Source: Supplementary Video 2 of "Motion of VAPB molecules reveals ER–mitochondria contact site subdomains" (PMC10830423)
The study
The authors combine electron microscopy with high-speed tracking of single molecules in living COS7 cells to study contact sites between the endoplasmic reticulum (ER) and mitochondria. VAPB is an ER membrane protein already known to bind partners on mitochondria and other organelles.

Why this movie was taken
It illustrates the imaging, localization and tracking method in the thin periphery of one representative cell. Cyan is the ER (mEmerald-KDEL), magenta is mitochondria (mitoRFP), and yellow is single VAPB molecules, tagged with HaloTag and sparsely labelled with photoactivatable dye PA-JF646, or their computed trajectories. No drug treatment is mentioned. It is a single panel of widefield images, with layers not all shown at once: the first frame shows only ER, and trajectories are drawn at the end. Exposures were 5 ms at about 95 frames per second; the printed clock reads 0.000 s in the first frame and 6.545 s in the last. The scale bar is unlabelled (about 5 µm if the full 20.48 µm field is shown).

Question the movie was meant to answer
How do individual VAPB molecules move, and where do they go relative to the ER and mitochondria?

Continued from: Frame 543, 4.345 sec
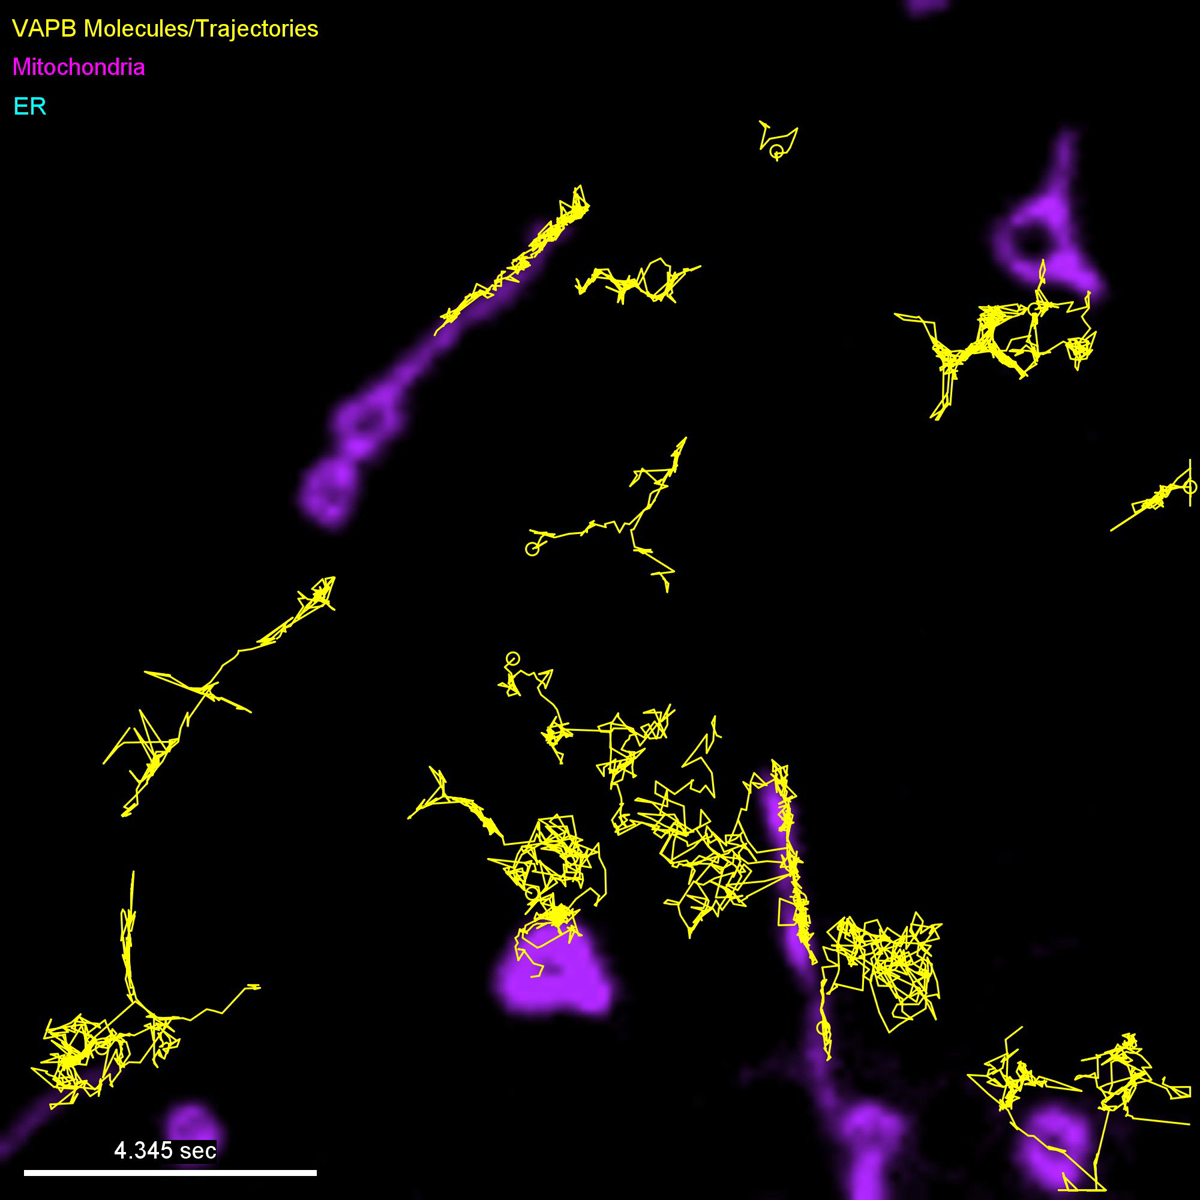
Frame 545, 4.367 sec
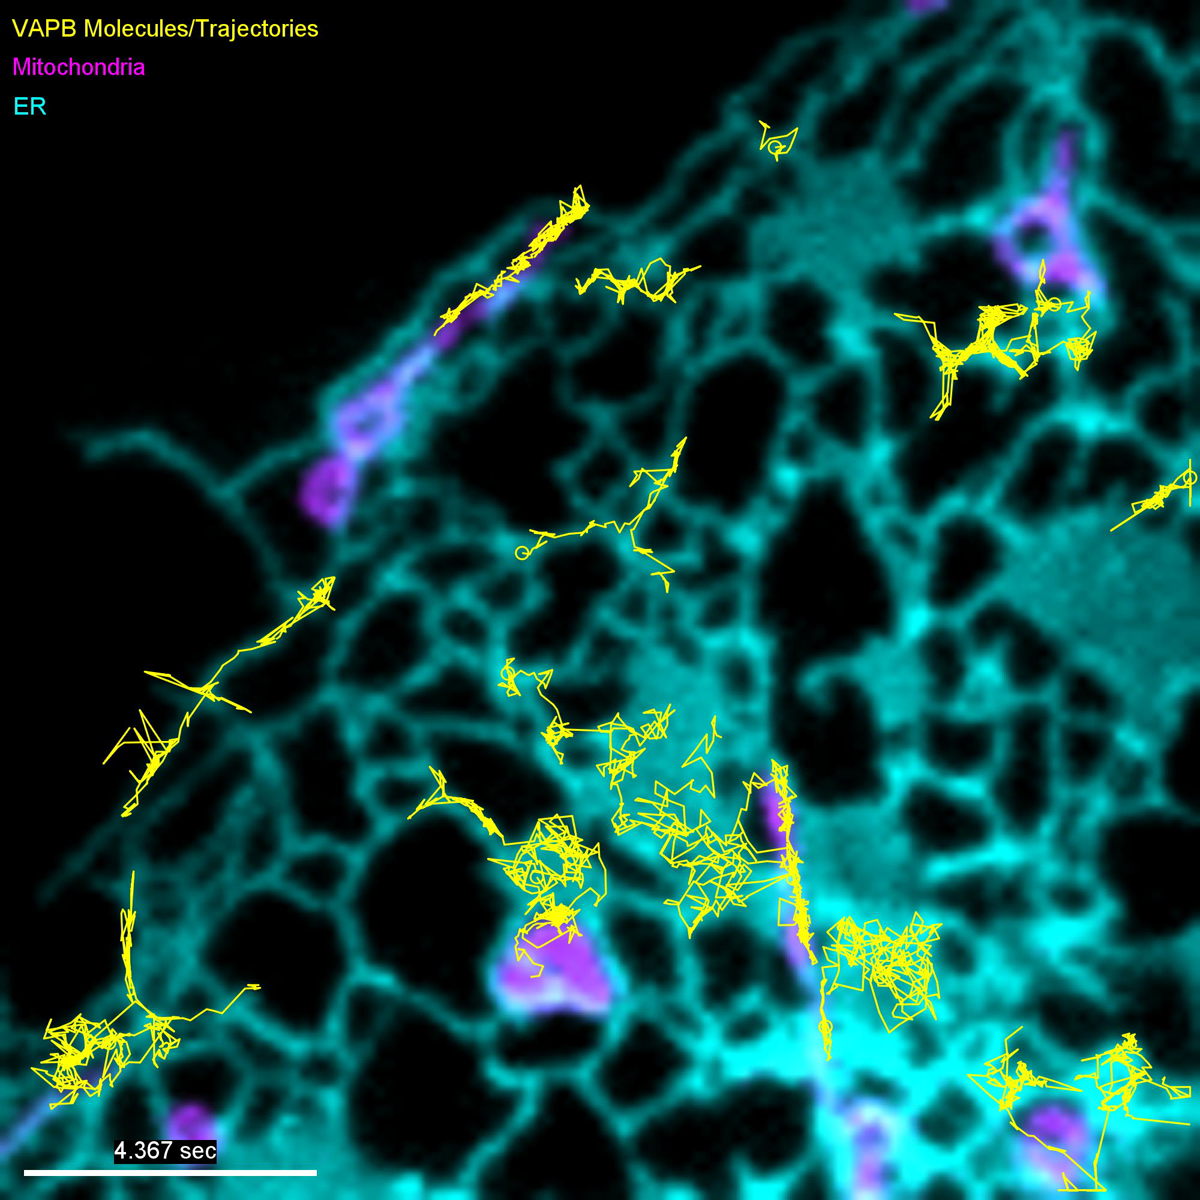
VAPB remains mobile during these 22 ms, about two exposures, and the returning ER layer shows again the membrane that guides it; the ER did not form anew. Beside the compact mitochondrion, the molecule in the looser loops moves about 0.3 µm and ends slightly farther from the tight knot, so it is still not recaptured. The molecule below the ring-shaped mitochondrion steps a similar distance. On the farther stretch of the central mitochondrion, the molecule hardly shifts, but two exposures cannot distinguish a pause from diffusion.

ER tubules line much of the upper-margin mitochondrion, supporting the idea that a neighbouring tubule channels that path. Its inner tip shows little ER signal, so apposition is probably uneven. The compact trail away from mitochondria falls on dense ER just below the smooth small patch, favouring confinement by ER shape.

The short free-ending tubule is still hooked, as it was before the ER was hidden, so the bend has lasted about a second or more, probably shaped by fluctuation or motor forces.

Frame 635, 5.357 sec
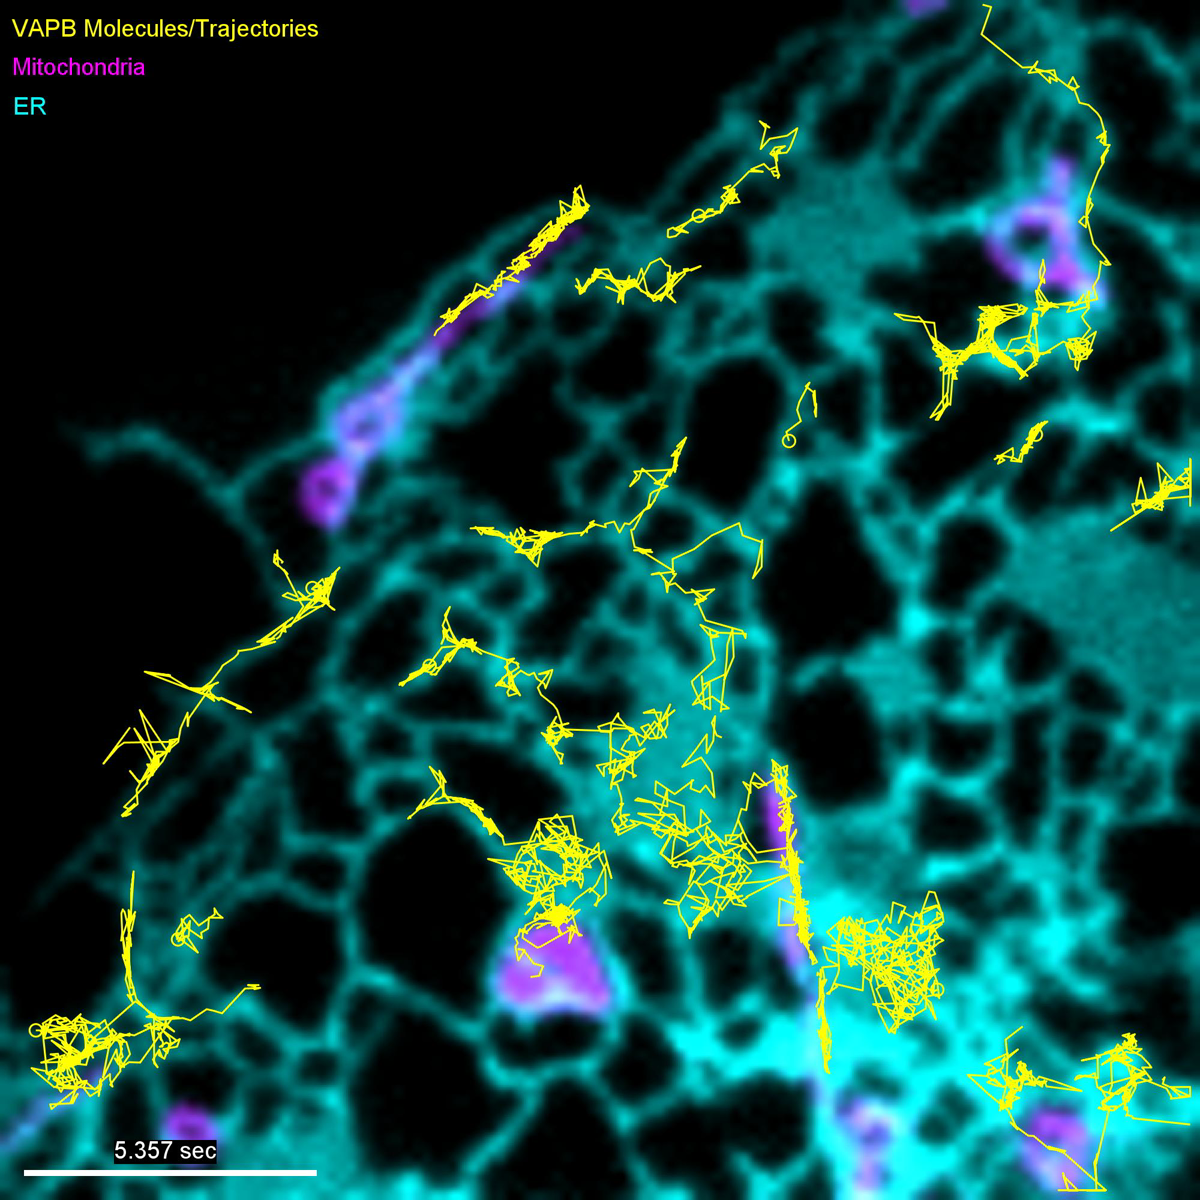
VAPB keeps exchanging between ER near mitochondria and the wider ER. Along the thin central mitochondrion, the first flank molecule is followed until about 4.6 s, at least 2.4 s after tracking is first shown, and the second shuttles on the farther stretch until about 4.9 s. Neither is seen to leave the flank before its marker ends, so bleaching or blinking cuts these stays short. A tubule held along the mitochondrion or repeated brief binding would both keep them there.

In contrast, the molecule below the ring-shaped mitochondrion rounds its tail, passes along its flank from about 4.45 s, and by about 5.14 s has followed an ER tubule to the top of the field, roughly 5-6 µm in all. This outpaces typical motor transport and is unusually direct for diffusion at the roughly 1 µm²/s estimated earlier. It may be a rare diffusive run, but one jump of about 1 µm suggests missed frames or a linking error.

The track in the dense ER beside the central mitochondrion keeps filling an area about 2 µm wide. Sheet-like or matrix geometry is likely, though a partner on another, undisplayed organelle could also hold it. Near the lower margin, a molecule is again in the compact region around the mitochondrial tip, perhaps a return or a second visitor.

The hooked tubule straightens again, favouring reversible bending. The ring-shaped mitochondrion changes outline only slightly.

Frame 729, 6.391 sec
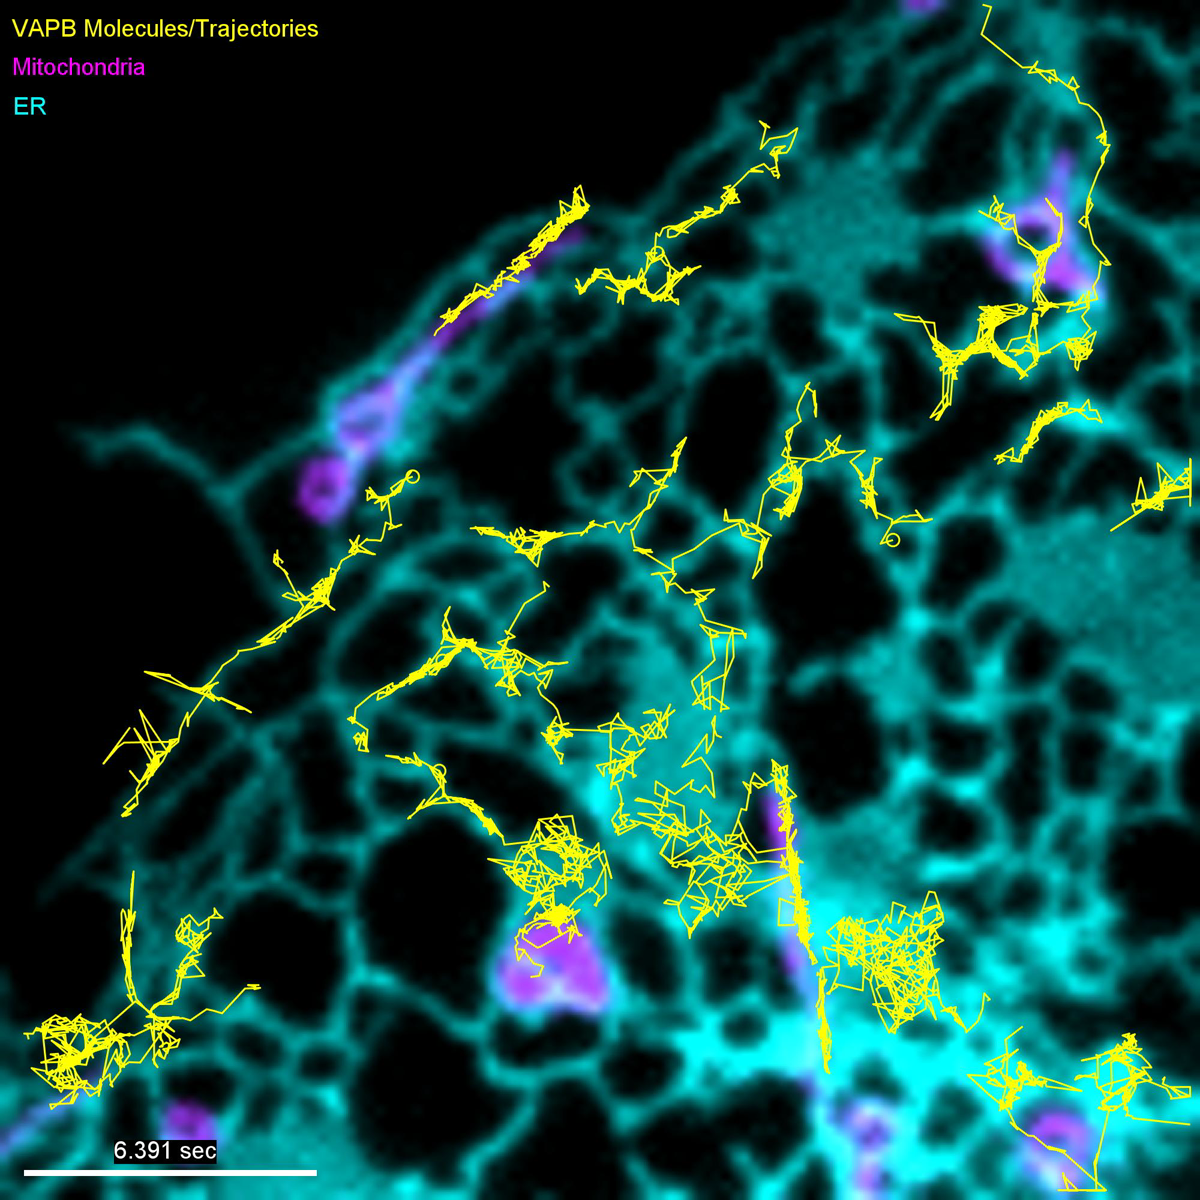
VAPB keeps redistributing by diffusion, and one confined molecule gets out. The track that filled the dense ER beside the central mitochondrion extends about 1 µm beyond its compact area by 5.863 s, so the confinement there was temporary. A sheet-like or matrix region with few exits would produce this, as would release from a weak partner.

At the ring-shaped mitochondrion, a molecule is tracked from about 5.47 s and roams on and around the ring for some 0.8 s. It runs up one arm, returns, crosses to the opposite side by about 5.95 s, and comes back to the first arm by 6.28 s. Its forked path is probably an ER branch crossing or wrapping the organelle; this is a contact candidate with prolonged proximity but no arrest, and overlap cannot prove tethering. A molecule from the marginal tubule travels about 2 µm to the end of the upper-margin mitochondrion, stays within about 0.5 µm there from roughly 5.95 to 6.28 s, and then edges away. A brief engagement or a short ER side branch would explain that pause.

Another rounds the rim of a large ER gap, far from mitochondria. The tight knot at the compact mitochondrion does not visibly grow, and both organelle layouts hardly change.

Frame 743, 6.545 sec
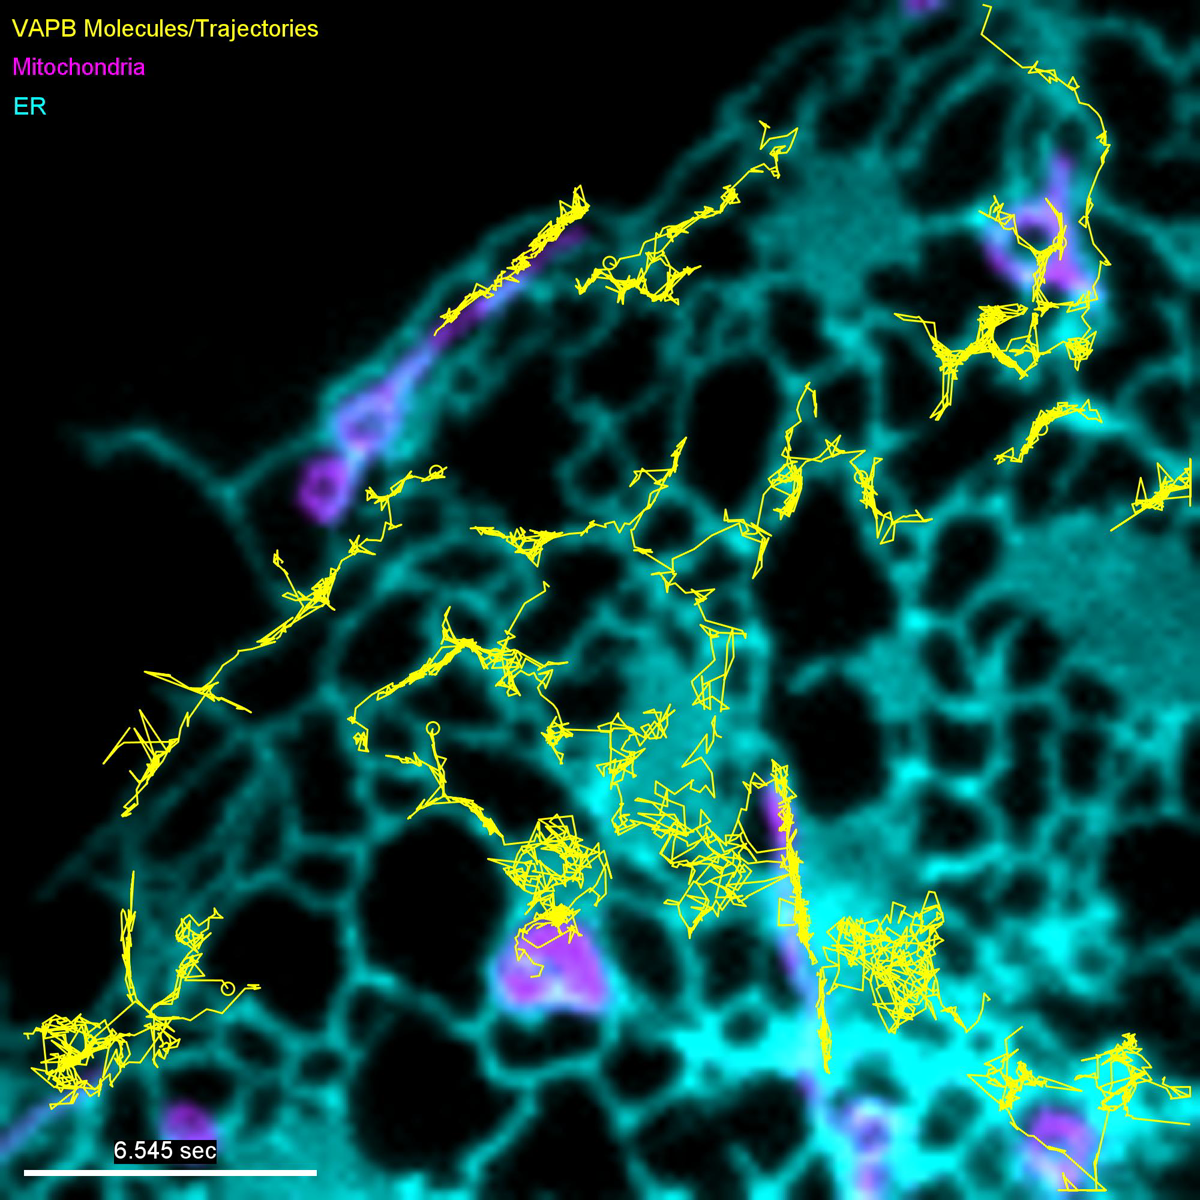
VAPB is still diffusing through the ER as the movie ends. The molecule that had paused at the end of the upper-margin mitochondrion moves another 0.4 µm or so away, so any engagement there was brief. At the ring-shaped mitochondrion, a marker is back by 6.413 s and stays on one arm to the end while still moving; this could be the earlier molecule or another, and just over 0.1 s is too short to tell holding from diffusion along that arm. Above the compact mitochondrion, a molecule enters a short side branch and ends about 0.7 µm farther from the organelle.

Away from mitochondria, the one at the rim of the large gap reverses and retraces about 1.2 µm of its path. The one on the older trail near the upper margin moves about 0.8 µm along a new route toward that mitochondrion's tip without reaching it. Near the lower margin, a molecule steps off its trail into the mesh.

ER and mitochondria barely change, and the tight knot does not grow. Overall, VAPB explores the whole ER with temporary confinement both beside mitochondria and away from them. Some of the former may be partner binding, but trail shape and widefield overlap alone cannot separate that from ER geometry.

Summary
VAPB diffuses within a continuous ER membrane, so ER shape guides where each molecule can go. From 0 to 6.5 s the network kept its overall plan while tubules flexed. One free-ending tubule began to hook by about 2.1-2.3 s and had straightened again by 5.357 s, and a small gap at the upper junction filled with ER before a molecule moved across it. Single VAPB molecules were displayed from 1.10 s and computed paths from 2.20 s. Tracks followed tubules, branched at junctions, reversed and spread across broad patches, with steps implying roughly 1 µm²/s, as expected for a tail-anchored membrane protein.

Mitochondria, displayed from 3.267 s, barely moved. The authors mark three paths as mitochondria-associated: a 3.5 µm path along the upper-margin mitochondrion, a tight knot at the compact one, and a trail along the thin central one. Two of the places where raw VAPB spots recurred most, before mitochondria were shown, lie at the edges of the last two. The knot's molecule left at about 2.8 s, whereas a molecule stayed on the central flank for at least 2.4 s while moving. Other molecules paused briefly at mitochondria, visited them and left, or explored ER far from them. Confinement also occurred in dense ER beside the central mitochondrion, where a track filled about 2 µm before extending outward by 5.863 s. Confinement near mitochondria is therefore suggestive of partner binding, known from other work, but is not specific to it.

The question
The movie answers this partly. It clearly shows that VAPB moves mainly by diffusion along the ER, visiting membrane beside mitochondria and membrane far away, with local and temporary confinement. The 2.948 s frame shows the ER guiding paths, the 3.267 s frames place them against mitochondria, and the 4.367 and 6.545 s frames show all three together.

Whether VAPB binds at contact sites is not resolved. Widefield overlap cannot measure a nanometre-scale gap, tubules force revisits, drawn trails accumulate old positions, and bleaching or blinking ends tracks early. One cell with few tracks cannot give reliable dwell times or show preference for mitochondria.

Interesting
1. The knot at the compact mitochondrion is about 0.5 by 0.4 µm. Raw spots recurred there from about 1.4 s, the path packed in until about 2.8 s, and the molecule then moved more than 1 µm in about 0.1 s. It may record capture and release of VAPB at a small contact. Confidence is moderate that confinement was real, low that it was binding. Track VAPB with a disrupted FFAT-binding site, or deplete PTPIP51, whose binding may not depend on its FFAT motif alone (PMC9473665), then image the same spot by electron microscopy.

2. One track passed the ring-shaped mitochondrion and ran roughly 5-6 µm along a tubule between about 4.45 and 5.14 s. This could be unusually fast diffusion or membrane flow, but a linking error is quite possible. Confidence is low. Check raw localizations, use sparser labelling, and compare with an inert ER membrane protein.

3. Several mitochondria have hollow, ring-like signal. They may be true rings or swollen organelles with displaced matrix, perhaps reflecting stress. The hollow appearance is clear; its cause is uncertain. Test with three-dimensional imaging, a membrane-potential dye and unilluminated controls.

